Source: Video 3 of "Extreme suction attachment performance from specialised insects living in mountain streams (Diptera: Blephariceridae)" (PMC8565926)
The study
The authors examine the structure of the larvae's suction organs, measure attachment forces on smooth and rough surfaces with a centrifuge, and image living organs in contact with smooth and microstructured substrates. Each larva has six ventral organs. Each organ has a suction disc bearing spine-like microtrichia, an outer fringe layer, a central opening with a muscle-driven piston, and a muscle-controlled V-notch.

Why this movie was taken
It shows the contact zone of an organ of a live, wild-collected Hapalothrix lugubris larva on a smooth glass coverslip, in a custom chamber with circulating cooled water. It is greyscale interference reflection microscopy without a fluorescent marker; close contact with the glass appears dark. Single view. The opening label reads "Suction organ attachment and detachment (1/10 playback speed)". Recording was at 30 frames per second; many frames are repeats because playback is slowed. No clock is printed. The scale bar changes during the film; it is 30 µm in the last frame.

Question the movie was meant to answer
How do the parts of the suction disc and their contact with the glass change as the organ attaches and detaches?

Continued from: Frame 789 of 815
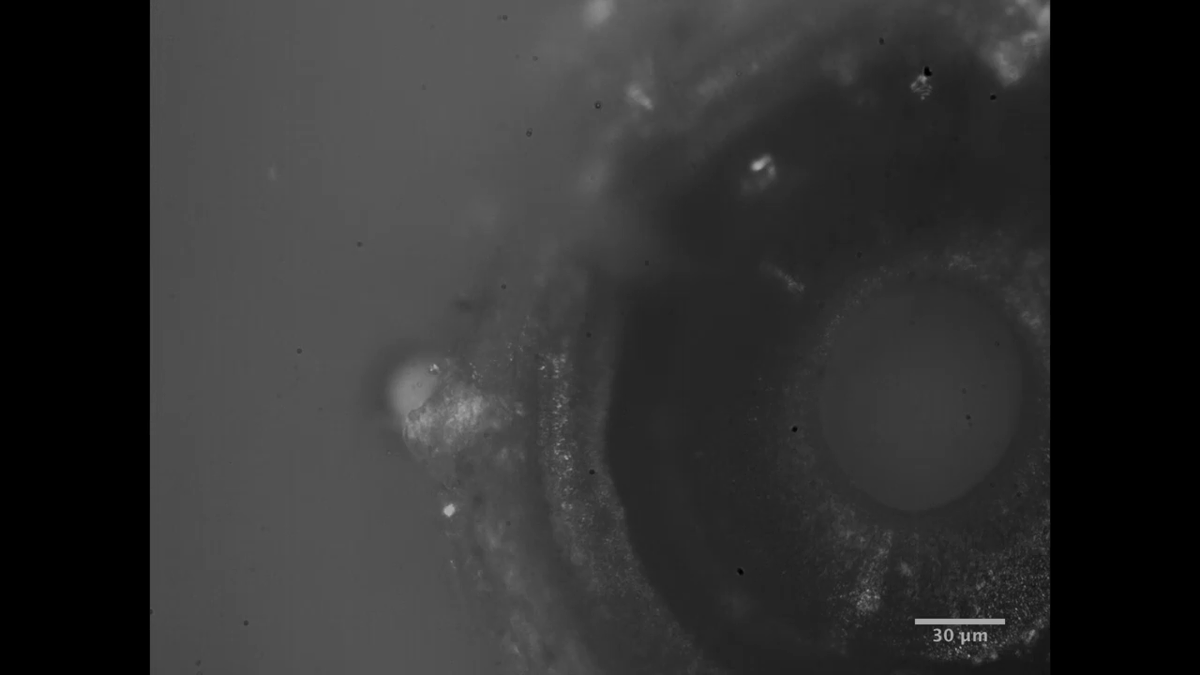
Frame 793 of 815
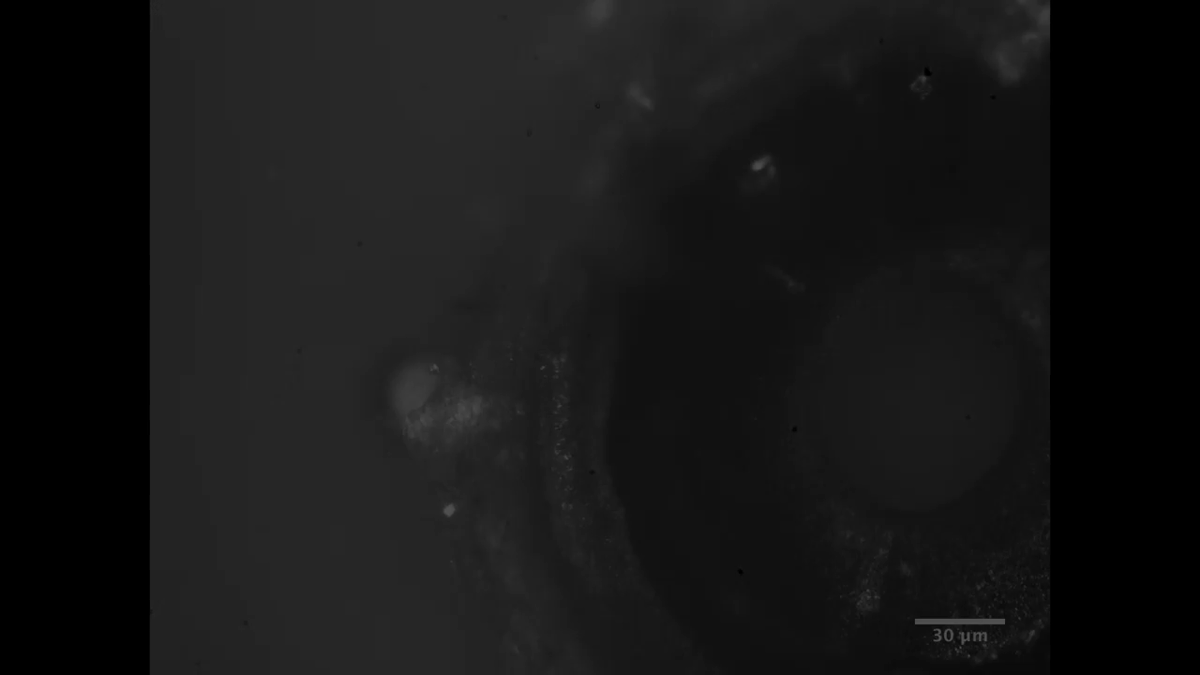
The organ shows no new movement because these frames repeat one recorded image: its V-notch is still open, and the fringe, rim ends and central opening are identical in place. That does not mean the larva has stopped sliding. The interval covers only about 0.01 s of real time, while a camera at 30 frames per second takes a new picture every 0.03 s. The last three recorded steps each carried the organ about 3.5–4 µm, so it was sliding at a nearly steady 0.1 mm/s when last seen.

The disc darkens and the microtrichia dim along with the scale bar, so this is the fade-out and not resealing. The sequence closes with the organ released but still near the glass. Notch opening before the slide remains the best-supported step, while water entry and the piston's role were not seen.

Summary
The larva holds on by pressing a flexible disc and fringe against the surface while a muscle-driven piston probably lowers the pressure beneath. It lets go by breaking that seal. In the first sequence (one-tenth speed), the organ was probably already attached at frame 39, with its V-notch shut, and began to loosen shortly before frame 169 as its inner rim broadened. By frame 217 the margin had lifted, starting at the V-notch, and the organ had moved about 80 µm within roughly 0.2 s. By frame 319 it had reattached: the grainy rim thinned from about 20 µm to a line in 0.1–0.3 s, the fringe spread and the notch narrowed. It then stayed in place until the fade-out near frame 433; its later blurring was refocusing.

The second sequence (one-fifteenth speed) shows an organ with a wider central opening (about 73 µm against 65 µm), perhaps a different one. It began with the notch closed (frames 513–543). By frame 651 the notch's inner end was parting and the rim was broadening. Just after frame 651 the notch opened across the margin within one camera interval, to roughly 30 µm. The organ barely moved for another 0.1 s, then slid about 13 µm by frame 757. It kept sliding, notch open, through frame 789; frame 793 adds no new image.

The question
The movie answers this partly. It is clearest for detachment: frames 543–757 show the V-notch parting from its inner end and opening across the margin while the disc has moved less than about 2 µm, followed by fringe blurring and sliding. Frames 169–217 agree on where the lift starts, but the organ was already sliding about 10 µm in the first image that showed it, so they do not give the order. This supports a muscle-opened valve over body pull lifting the whole rim, although neither muscles nor water flow were seen. In the related *Blepharicera*, dyed water enters through the equivalent nick just before detachment (PMC7286893).

Attachment is seen once. Frames 217–319 show the rim thinning, first beside the notch and then around the disc, with the fringe spreading and the notch narrowing. Focus was steady for most of this, so the settling of the margin is real. Microtrichia tip contact, pressure and piston strokes were not resolved, and darkness could mean recessed cuticle as well as contact.

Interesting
1. The grainy inner rim broadens before release, from about 6 to 13 µm and then about 20 µm once released, and thins again on reattachment (frames 169–319); it broadens from about 8 to nearly 20 µm beside the notch in frames 543–651. The margin may tilt as it is unloaded, exposing more microtrichia. I am fairly sure of the change, because debris on the glass shows steady focus through most of it in the first sequence, and unsure of the cause. Multi-wavelength interference imaging could map its height.

2. The closed notch looks like two pressed flaps that part slowly from the inside and then spring open across the margin in about 0.03 s (frames 543–757). Low pressure inside might help hold them shut until muscle pulls them apart. I am fairly sure of the order in this one release, but the mechanism is a guess. Tracer beads, faster imaging and cutting the notch muscles could test it.

3. The organ slides while its rim and central opening remain visible near the glass (frames 757–789). Unsealing without a full lift might allow quick repositioning in fast currents and limit the risk of being swept away. The slide is clear, but its benefit is speculative. Side-view filming of larvae in controlled flow could measure lift height and compare how often they slide or step.

